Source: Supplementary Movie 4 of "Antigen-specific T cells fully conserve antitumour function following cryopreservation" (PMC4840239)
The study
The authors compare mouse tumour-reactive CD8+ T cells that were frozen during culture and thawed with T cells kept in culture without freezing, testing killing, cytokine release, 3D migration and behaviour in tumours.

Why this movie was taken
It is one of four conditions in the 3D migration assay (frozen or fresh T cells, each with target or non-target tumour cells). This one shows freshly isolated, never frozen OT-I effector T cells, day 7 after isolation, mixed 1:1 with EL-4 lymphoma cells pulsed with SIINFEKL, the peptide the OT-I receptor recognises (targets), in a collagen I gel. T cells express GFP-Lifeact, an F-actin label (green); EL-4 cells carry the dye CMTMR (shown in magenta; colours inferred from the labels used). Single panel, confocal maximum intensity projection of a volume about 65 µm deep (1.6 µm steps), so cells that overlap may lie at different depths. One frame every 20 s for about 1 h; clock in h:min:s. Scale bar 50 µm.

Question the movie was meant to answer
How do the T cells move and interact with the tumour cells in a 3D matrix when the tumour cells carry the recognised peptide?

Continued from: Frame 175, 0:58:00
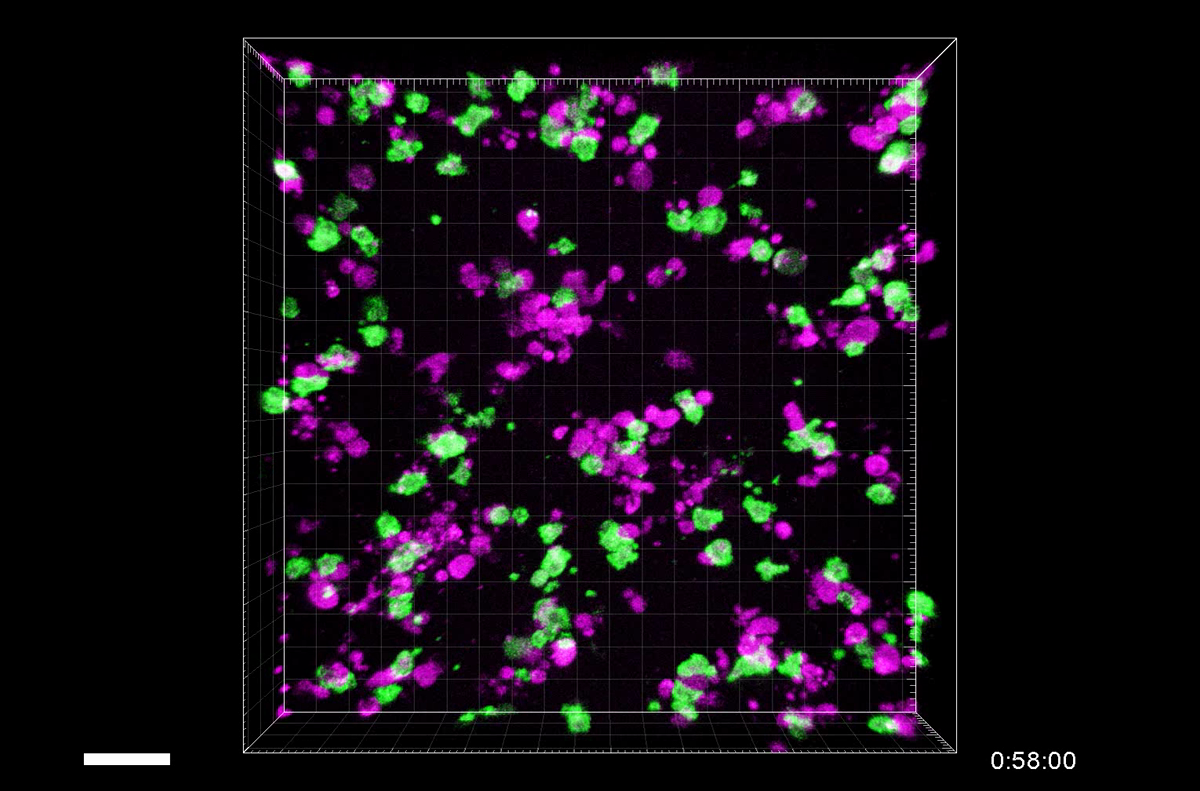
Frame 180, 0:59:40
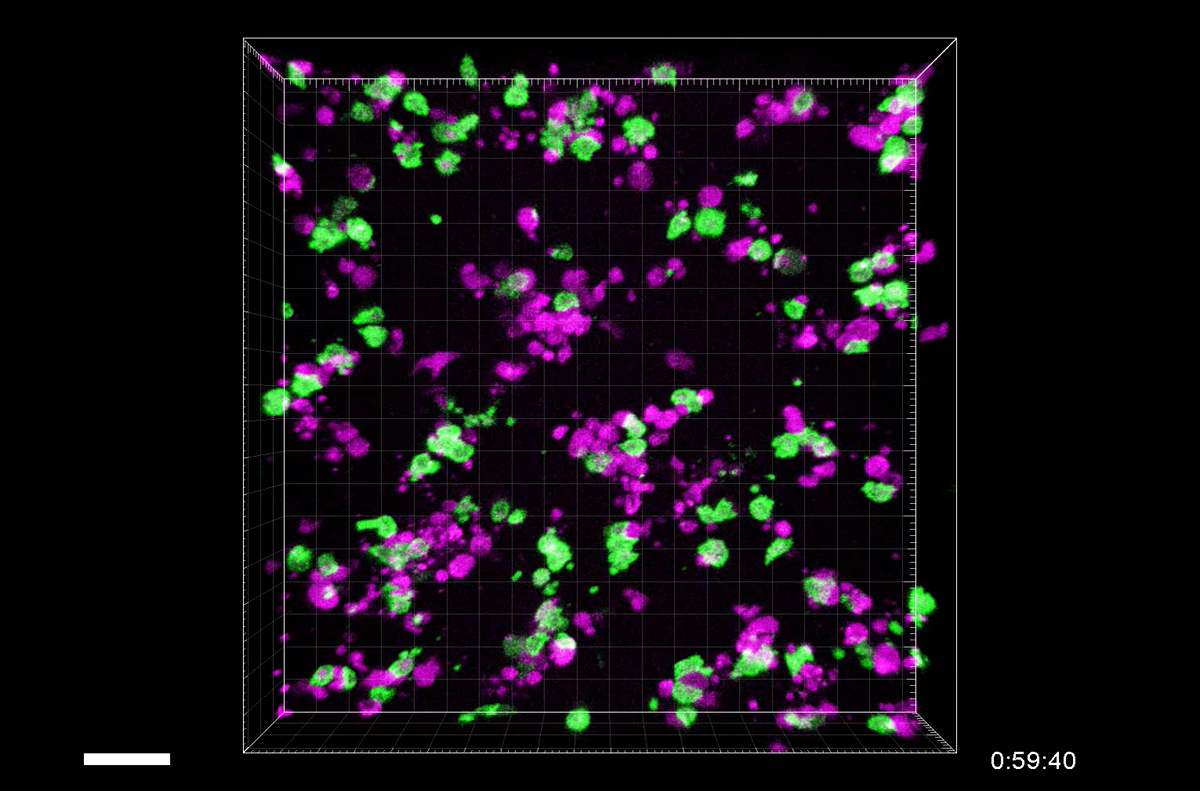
The T cells end the hour as they have spent most of it, some committing to a target while others keep searching. In the lower right, the T cell on the upper side of the large EL-4 cell slides down over it until it overlaps nearly the whole target. This strengthens the reading of antigen-driven arrest and spreading, although depth could exaggerate the overlap.

Near it, a lone T cell narrows from an irregular shape and crawls away at about 6 µm per minute. Left of centre, another T cell climbs at a similar speed toward a T-cell group. On the right, an elongated T cell draws up and broadens against a neighbour. At the bottom edge, a T cell rounds up with no visible target, so rounding alone still does not report recognition.

The central cluster's T cells hold, and no further EL-4 cell breaks up. The movie therefore supports dynamic, antigen-compatible engagement; the one early EL-4 break-up suggests killing but does not establish it. Attributing the holding to peptide requires the non-target condition.

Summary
Effector CD8+ T cells crawl through collagen by remodelling actin. In other work, peptide recognition stops them and promotes adhesion and lethal granule release. Here, many T cells already touched SIINFEKL-pulsed EL-4 cells at 0:00:00, and most stayed within about a cell diameter by 0:05:00. From 0:10:20 the population was clearly mixed. T cells in the central cluster largely remained with their targets to 0:59:40, reshaping, shifting between neighbours and occasionally thinning out. Others detached, trailed narrow Lifeact-positive rears, crawled at roughly 3–12 µm per minute, and joined targets or other T cells. One passed through the largest cluster without stopping (0:28:00–0:31:40), then spread over an EL-4 cell nearby (0:38:40). One EL-4 cell shrank and broke into small bodies after T cell contact (0:05:00–0:14:00), but most released targets stayed round and dye-filled. Two T cells appeared to die, one collapsing at 0:29:00–0:29:40 and one blebbing apart by 0:46:20.

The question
Largely answered. With recognised peptide, most T cells move little while a minority crawls between contacts that last from a minute to nearly the hour. Over 3-minute steps, tracked T cells shifted at a median of about 1.0 µm per minute here and 0.7 in the frozen-cell target movie, against 1.8 and 1.6 in the fresh and frozen non-target movies. The slowing therefore goes with peptide, in frozen and fresh cells alike. This is one movie per condition, tracked in projection with different cell densities, so it is supportive rather than statistical. Persistent holding is clearest in the central cluster; arrest with spreading at 0:38:40 and 0:58:00–0:59:40; release and onward crawling at 0:31:40 and 0:38:40. Contact alone does not ensure arrest. Killing is suggested once but not demonstrated: there is no death reporter, and small CMTMR bodies also increased in the non-target movies.

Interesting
T cells carry target material at their front. One reached a small CMTMR body lying still in the gel and crawled off with it (0:37:40–0:49:00), and others did the same at 0:31:40–0:35:00, about 0:46:00 and after 0:54:40. A whole EL-4 cell travelled about 22 µm ahead of a polarised T cell (0:52:00–0:54:40). The carrying is fairly certain. Pushing is more likely than towing because the fastest-moving EL-4 material always had a T cell attached. Selective inhibition of motility in either partner, with 3D tracking, would decide.

The EL-4 break-up above the largest cluster fits apoptosis after a lethal hit. Confidence is moderate, because an EL-4 cell brightens at the same site by 0:28:00 and a change of depth is possible. A caspase reporter in the targets would test it.

The abrupt T-cell collapse and the slow blebbing left Lifeact fragments in place, unlike T cells that fade out of depth. T-cell death is likely; its cause (attack by other T cells, activation-induced death, handling or light) is unknown. Annexin V staining, with the non-target condition as comparison, would help.

